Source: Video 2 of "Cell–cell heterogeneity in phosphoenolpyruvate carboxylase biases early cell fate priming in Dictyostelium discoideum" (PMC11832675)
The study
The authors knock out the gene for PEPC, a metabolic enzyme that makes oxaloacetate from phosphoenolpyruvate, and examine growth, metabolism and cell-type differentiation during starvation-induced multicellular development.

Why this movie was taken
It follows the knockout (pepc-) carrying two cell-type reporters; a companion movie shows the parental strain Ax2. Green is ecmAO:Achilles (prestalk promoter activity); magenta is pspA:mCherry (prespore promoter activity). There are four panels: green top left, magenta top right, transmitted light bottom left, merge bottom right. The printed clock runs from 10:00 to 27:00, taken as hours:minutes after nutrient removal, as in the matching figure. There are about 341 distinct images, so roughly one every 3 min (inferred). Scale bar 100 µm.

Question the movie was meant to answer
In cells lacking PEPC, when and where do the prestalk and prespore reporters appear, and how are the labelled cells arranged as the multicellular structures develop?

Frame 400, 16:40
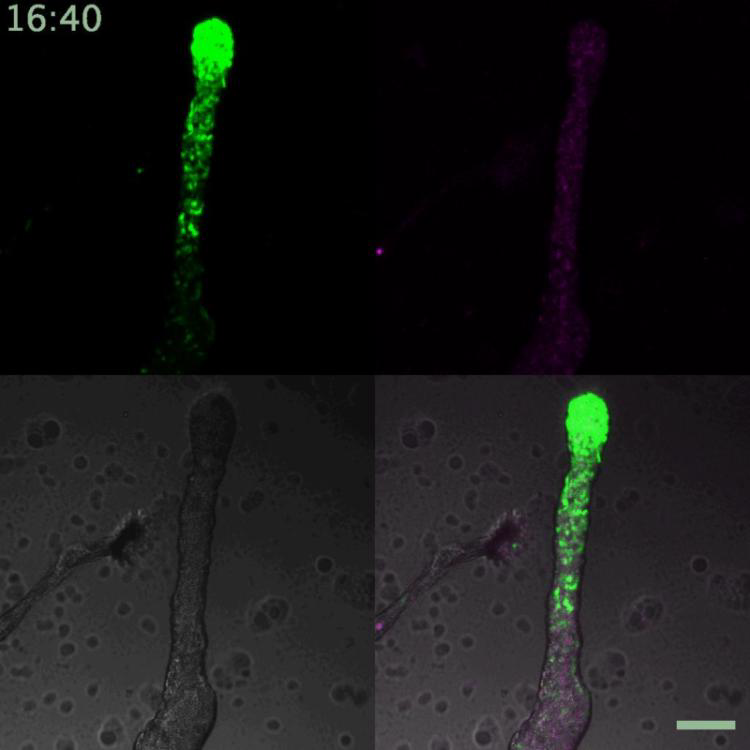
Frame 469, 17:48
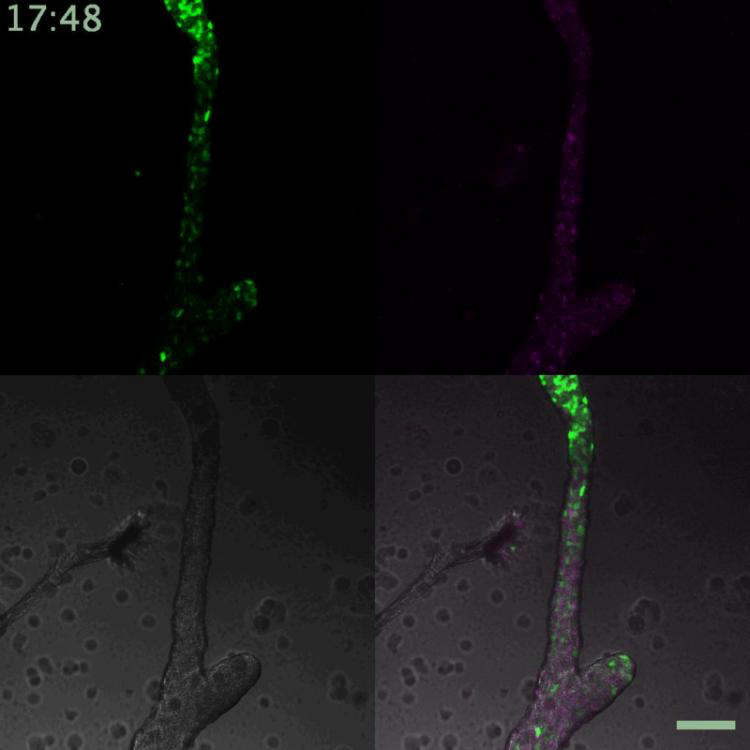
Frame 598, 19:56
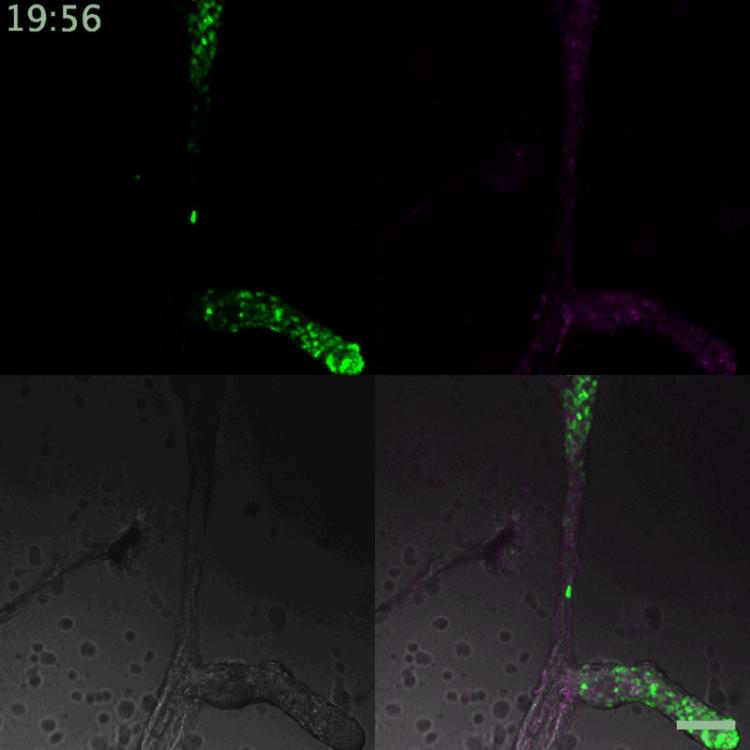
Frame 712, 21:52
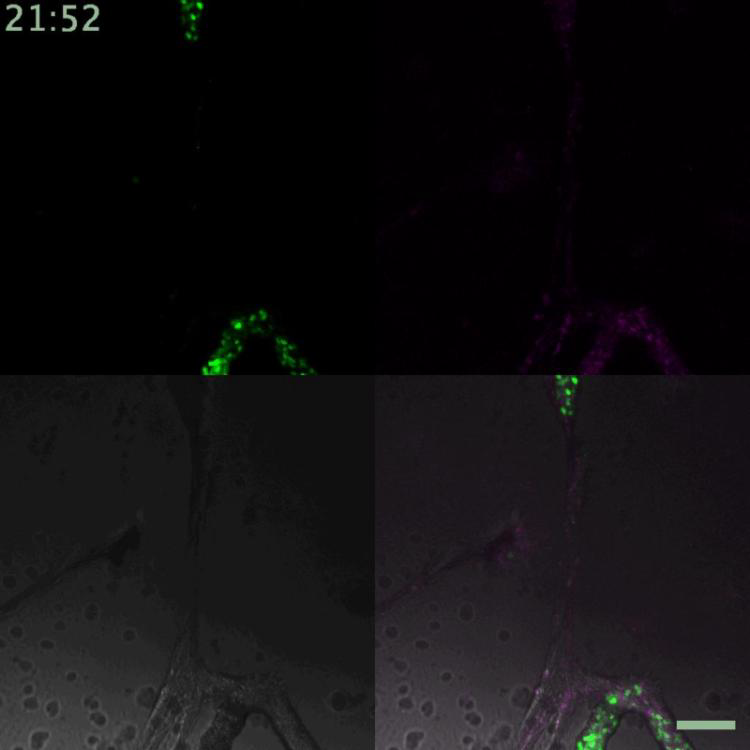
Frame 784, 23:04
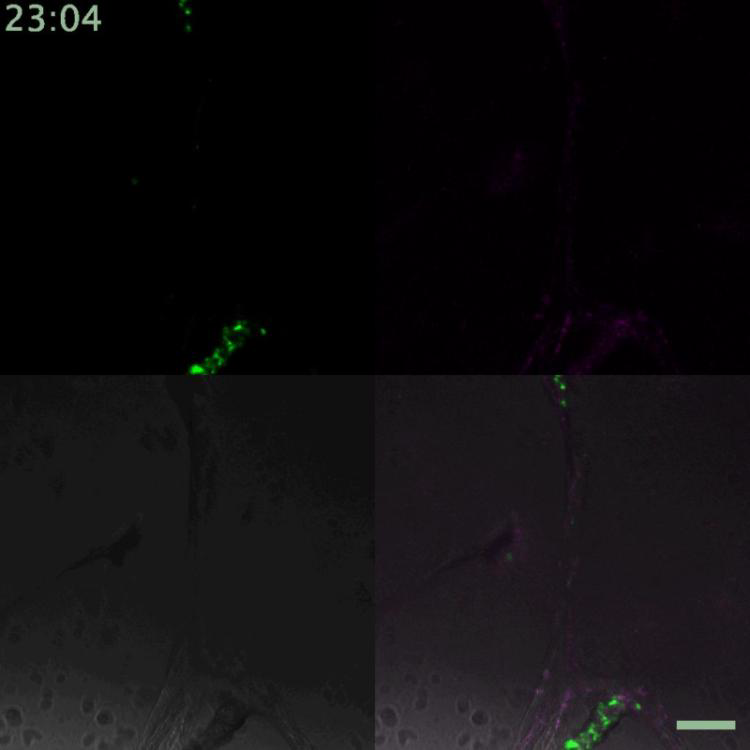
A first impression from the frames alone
Slug tails twice make a new tip and split into separate slugs. Seen: a side bud at the tail (about 17:14) becomes an ecmAO-capped slug by 19:56. The tail of that slug then buds again on the inner side of a bend (about 20:40–21:12), and cells drain both ways until the arms separate by about 23:04. Established: a wild-type slug tip normally suppresses rivals. Inference: tip dominance is short-ranged or weak here, or the double-low tail cells respond poorly to it. Repetition within one lineage is more notable than one chance branch, but causation by PEPC loss is untested.

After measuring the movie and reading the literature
Slug tail buds new slugs, twice in succession
In one slime-mould slug lineage lacking the PEPC enzyme, a side tip grew from the rear and became a second slug, whose own rear then did the same; three similar late side buds in the paper's mostly normal mixed movie mean that the mutation need not be the cause.

What is not tested comes first. There is one pepc- lineage, no length-matched Ax2 or rescue, and no signal measurement, so neither PEPC loss nor short-ranged tip dominance is shown as the cause.

The events are real: 2 successive buds in 1 lineage. A slug's tip normally suppresses competitors. From about 16:00 the wide foot of the second slug swells on one side, is notched by 16:50 and is a distinct lobe by about 17:10. It begins poor in ecmAO-bright cells, gains a bright cap and advances at about 90 µm/h. The parent stem keeps its width to 18:24, so the tip arises in continuous tissue. The branch's own tail bulges on its inner side by 19:58, bears an ecmAO-capped tip at about 21:00, and cells drain both ways until the arms part at about 23:00. The abrupt green there is partly a focal-plane effect. The first slug did not bud while in view.

Other movies divide. In the 1:9 pepc-:Ax2 chimera, 3 late side or rear buds appear on 2 slugs. In the 2 measured, mutant cells were undetectable at emergence (0 green pixels, against 50-112 at the leading tip); one acquired them from 14:09 and the other never did by 14:39. Local mutant cells are therefore not needed to start these buds. But the chimera's leading tips are mutant-rich, and no bud had separated by the end. Pure Ax2 speaks against a general effect: 0 buds in 16 h on about 4 slugs. Those slugs are mostly about 135-300 µm, whereas bud 1 arose about 500 µm behind its tip, so they are a weak control; their Y-shape is a collision. All this was filmed in a 50 µm paraffin-filled gap, which may promote pile-ups, although a similar mount is reported as harmless.

I favour, at about 60%, ordinary regulation by cells left in a thick rear far from the tip, with PEPC loss as the main rival at about 25%. A late joiner at bud 1's hidden foot cannot be excluded; bud 2 has none.

Fig 5B stops at 16:00, and neither the passages read nor Figs 3, 5, 6 describe tail budding. The nearest paper opened, on DIF-less slugs, already has the posterior part making a new tip after break-up; IBMX gives mostly posterior secondary tips in Ax2. What remains is the order, tip before break, and one repeat with a migrating daughter. This is a clear new case of a known behaviour, worth a length-matched count.

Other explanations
1. PEPC loss weakens tip dominance or the rear's response (about 25%). For: 2 successive buds; 0 buds in pure Ax2; reduced prespore cells and no sharp prestalk boundary (Fig 5); sluggers; the mutant-rich tips in Video3; DIF-less slugs break up with a new rear tip. Against: one lineage; Video3 buds start without detectable mutant cells; Video1 slugs are mostly about 135-300 µm long. Rescue not filmed.
2. Mounting: a 50 µm paraffin-filled gap with inverted agar favours pile-ups. May add to any other cause (about 40% that it contributes). Against: Video1, described as the same method, shows no buds; a similar mount is reported to allow normal development for more than 12 h.
3. A separate mound or slug joined the hidden foot and supplied bud 1 (about 10%). Not excluded for bud 1; bud 2 is inside the field and no incomer is seen.
4. Agar damage or obstacle (under 10%): none visible.
5. Imaging artefact (under 2%): seen in transmitted light and fluorescence.

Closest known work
Nearest: PMC2726288 (opened). DIF-less stlB-/dmtA- slugs break up and the posterior part forms a new tip. Same: slug rear regulates into a new organiser. Differs: they break almost at once, about 1/3 of the way back, and the rear generally fruits on the spot; here the tip comes first, the daughter migrates, and it repeats once. That sequence, in one lineage, is all that is left as new. PMC3488011 (opened): caffeine or IBMX gives secondary tips in Ax2 slugs, with IBMX mostly posterior; drug-induced. PMC1431509 (opened): calcineurin B silencing breaks tip dominance on rising sorophores; 10% wild type restores it. PMC2890595 (opened): wild-type mounds break into several fingers; mounds, not tails. PMC6345914 (opened): similar mount. PMC6478855 and PMC12711200 (abstracts only): tip cAMP waves and tip organiser.

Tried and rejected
Repeated or spliced frames: none found. Bud 1 as a result of a thinned or snapped stem: rejected, width unchanged to 18:24. 'Sudden' bud 2: rejected, a bulge precedes it by about an hour and the abrupt green is partly a focal-plane effect. Video1 Y-shape as an Ax2 branch: rejected, one slug's tip runs into and past another's tail. Mutant cells seeding the Video3 buds: not supported in the 2 buds measured, with a positive control. First full-movie script ran out of memory. A loose Video3 bud box in a check included parent tissue and was replaced by a check.
Against my reading: 0 buds in pure Ax2; pepc- cells do enter the lateral bud from 14:09; no Video3 bud has separated by the end.

